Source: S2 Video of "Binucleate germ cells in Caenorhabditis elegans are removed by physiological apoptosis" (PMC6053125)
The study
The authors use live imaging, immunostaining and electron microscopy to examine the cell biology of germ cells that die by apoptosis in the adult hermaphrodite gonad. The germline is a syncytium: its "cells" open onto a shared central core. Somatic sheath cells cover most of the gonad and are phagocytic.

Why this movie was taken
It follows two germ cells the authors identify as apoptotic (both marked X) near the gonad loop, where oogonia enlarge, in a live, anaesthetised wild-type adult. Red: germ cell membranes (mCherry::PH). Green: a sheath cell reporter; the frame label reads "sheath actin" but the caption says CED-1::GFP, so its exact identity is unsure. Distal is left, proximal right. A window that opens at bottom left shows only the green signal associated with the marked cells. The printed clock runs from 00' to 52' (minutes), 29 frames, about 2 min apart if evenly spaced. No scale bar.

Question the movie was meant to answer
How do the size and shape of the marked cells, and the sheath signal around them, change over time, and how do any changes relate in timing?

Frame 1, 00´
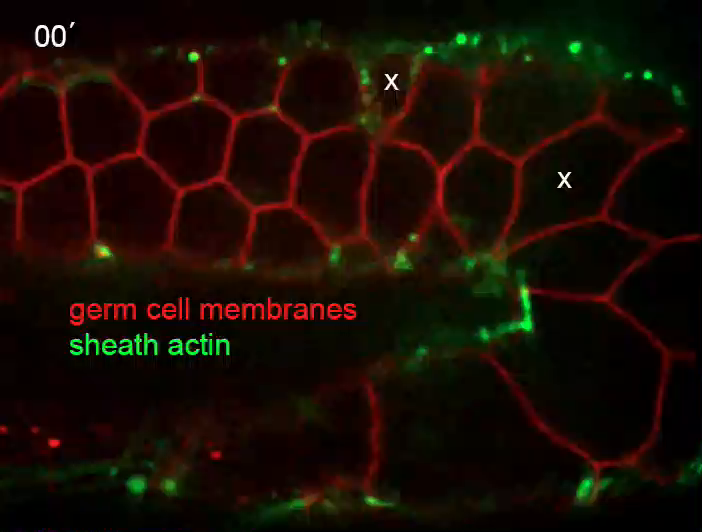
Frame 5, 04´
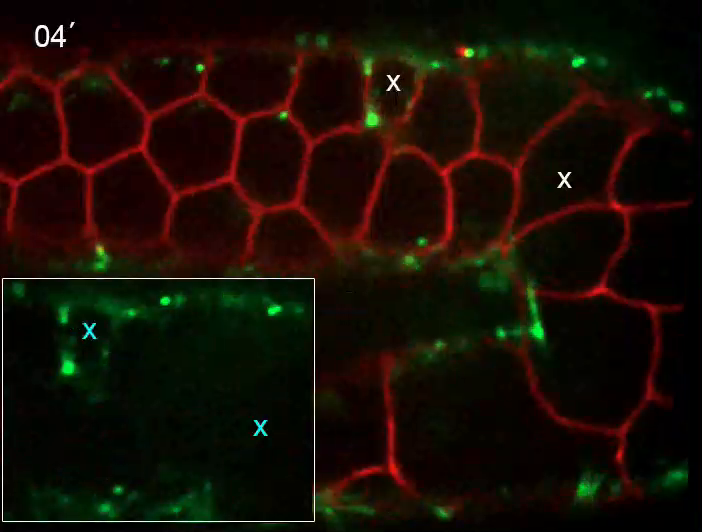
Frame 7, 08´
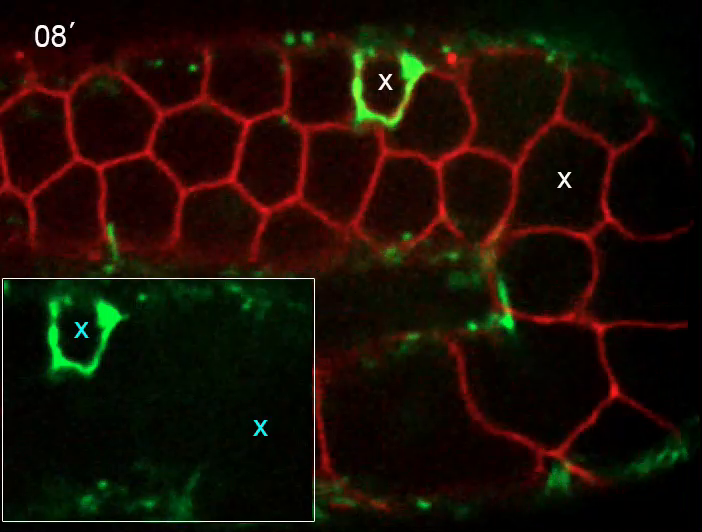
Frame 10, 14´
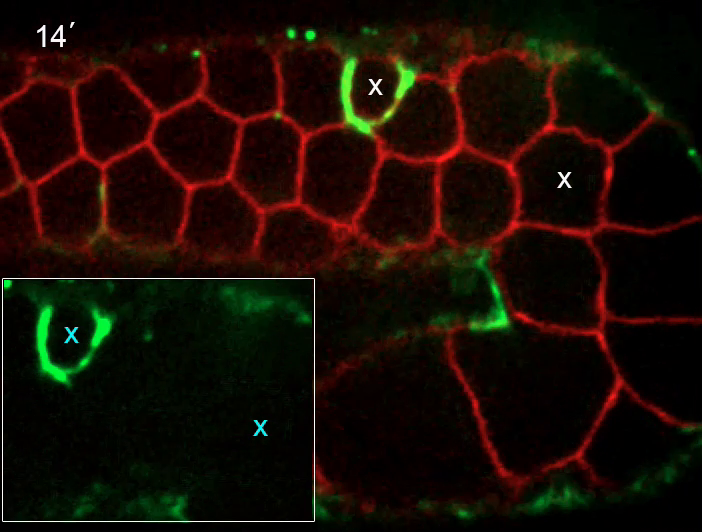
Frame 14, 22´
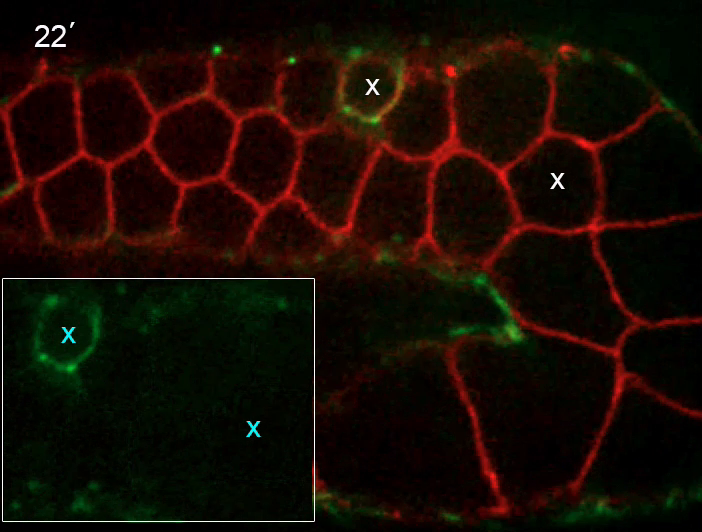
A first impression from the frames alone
A dying germ cell loses about half its section before any visible sheath wrap, then barely shrinks while it is wrapped. Seen: the cell falls from large and angular at 00' to about half that section and round by 34'. The first reporter strip appears at 34', and enclosure from 34' to 44' adds little further loss. Unmarked cells lose about a seventh on average, so drift explains part of the fall but not most. Inference: visible phagocytic squeezing is unlikely to drive the early shrinkage. The cell may lose cytoplasm through its opening to the syncytial core, or lose water. Published tracking also finds shrinkage before corpses are visible, so the order is not new. The sharp separation of the two phases within one cell is the useful part.

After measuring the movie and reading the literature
Dying germ cell shrinks before being wrapped
One dying worm germ cell lost half of its visible cross-section over about half an hour before a neighbouring scavenger cell visibly began to wrap it, and its size then levelled off; the source paper already states that order for this very movie.

What cannot be tested comes first: one cell, one optical plane, no volume, no tracer. In this movie 1 of 1 testable dying cell shrinks before it is visibly wrapped; the second marked cell is small and beside sheath reporter from the start.

Within that limit the observation holds. The proximal marked oogonium falls from about 10,300 pixels at 00'-04' to 5,176 at 34', half its section, while becoming rounder. The value at 34' is the same in nine segmentation settings. Sheath reporter, corrected for red bleed-through, is absent from its edge from 14' to 32', covers 15% at 34' and 82% by 44'. A broken line puts the end of shrinkage at 37' (33-40'), with a slope near zero afterwards.

Ten unmarked cells averaged 89% of their starting section at 34', the lowest 69%, so drift explains a small part of the fall. The contrast fades later: by 52' two controls had fallen to 48% and 57%, as low as the dying cell, in the part of the field that blurs. Also, 34' is first wrap in this plane, not first contact; early on the cell's tip abuts sheath reporter at the inner bend. Fig 2D shows wrapping spreading in depth, so earlier wrapping out of plane remains possible.

The interpretation, that visible squeezing is unlikely to drive the early loss, is supported by a case with no engulfment. In S1 Video (ced-1), 1 of 1 measurable dying cell falls from about 6,000 pixels to 4,304 by 34' and then slows, reaching 3,873 at 62', while two neighbours stay level. The other two dying cells there meet the frame edge and could not be measured. Export through the ring channel is the paper's conclusion, backed by its Fig 3 and S3 Fig; here it is inference, and water loss is not excluded.

None of this is new. The source paper writes that 'the largest apoptotic cells shrank considerably before any wrapping was evident (S2 Video)', shows this cell in Fig 2E, and draws fast shrinkage, closure and slow shrinkage in Fig 1E. A 2024 study tracked shrinkage 1-2 h before corpses; a 2021 study proposes a hydraulic cause. What is left is the area curve and the near-coincidence of its end with first wrap, in one cell. The paper's finding that wrapping usually accompanies shrinkage speaks against making that a rule. I score it real, reasonably interpreted, and already in the source paper.

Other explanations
1. Out-of-plane wrapping or sheath pressure starts earlier and contributes: about 15%. For: basal faces normally touch sheath; Fig 2C-D show wrapping usually during shrinkage; the tip abuts sheath at 00-08'. Against as main cause: ced-1 shrinkage.
2. Tilt, rotation or z drift changes the section: under 10% as main cause, likely a share of the first 10 minutes. For: field-wide decline, two controls as low as X by 52'. Against: controls at 34' average 0.89, cells left and below X gained 13% and 20%.
3. Water loss rather than export: about 10%, untested here. Fig 3 and S3 Fig favour export.
4. Wrapping itself stops the shrinkage: about 5%. The ced-1 cell slows without it.
5. Hydraulic or actomyosin-driven shrinkage upstream of death: compatible; this movie cannot separate cause from consequence.

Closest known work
PMC6053125 (source, opened): same cell, same order stated; only the curve, break time and perimeter coverage are added here.
PMC11376560 (passages opened): cells shrink in basal area 1-2 h before DIC corpses (16 tracked cells), with volume loss and ring constriction 30-45 min before corpses; aligned to corpse, not to first sheath wrap.
PMC8548275 (passages opened): hydraulic instability makes some germ cells shrink and die; addresses cause, not wrapping time.

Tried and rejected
Drift, focus or scaling as main cause to 34': rejected by ten controls, though two controls match X by 52'. Bleed-through as false wrap: removed by local green/red ratio. Single exponential: worse fit (residual sum 4.2M against 1.5M). Segmentation choice: nine settings agree at 34'. Wrapping as the cause of levelling-off: ced-1 cell slows unwrapped. Other two S1 dying cells: outlines unreliable at the frame edge, areas fluctuate (5,125 to 5,159; 5,780 to 6,177), so they neither support nor refute. Distal X: not testable.

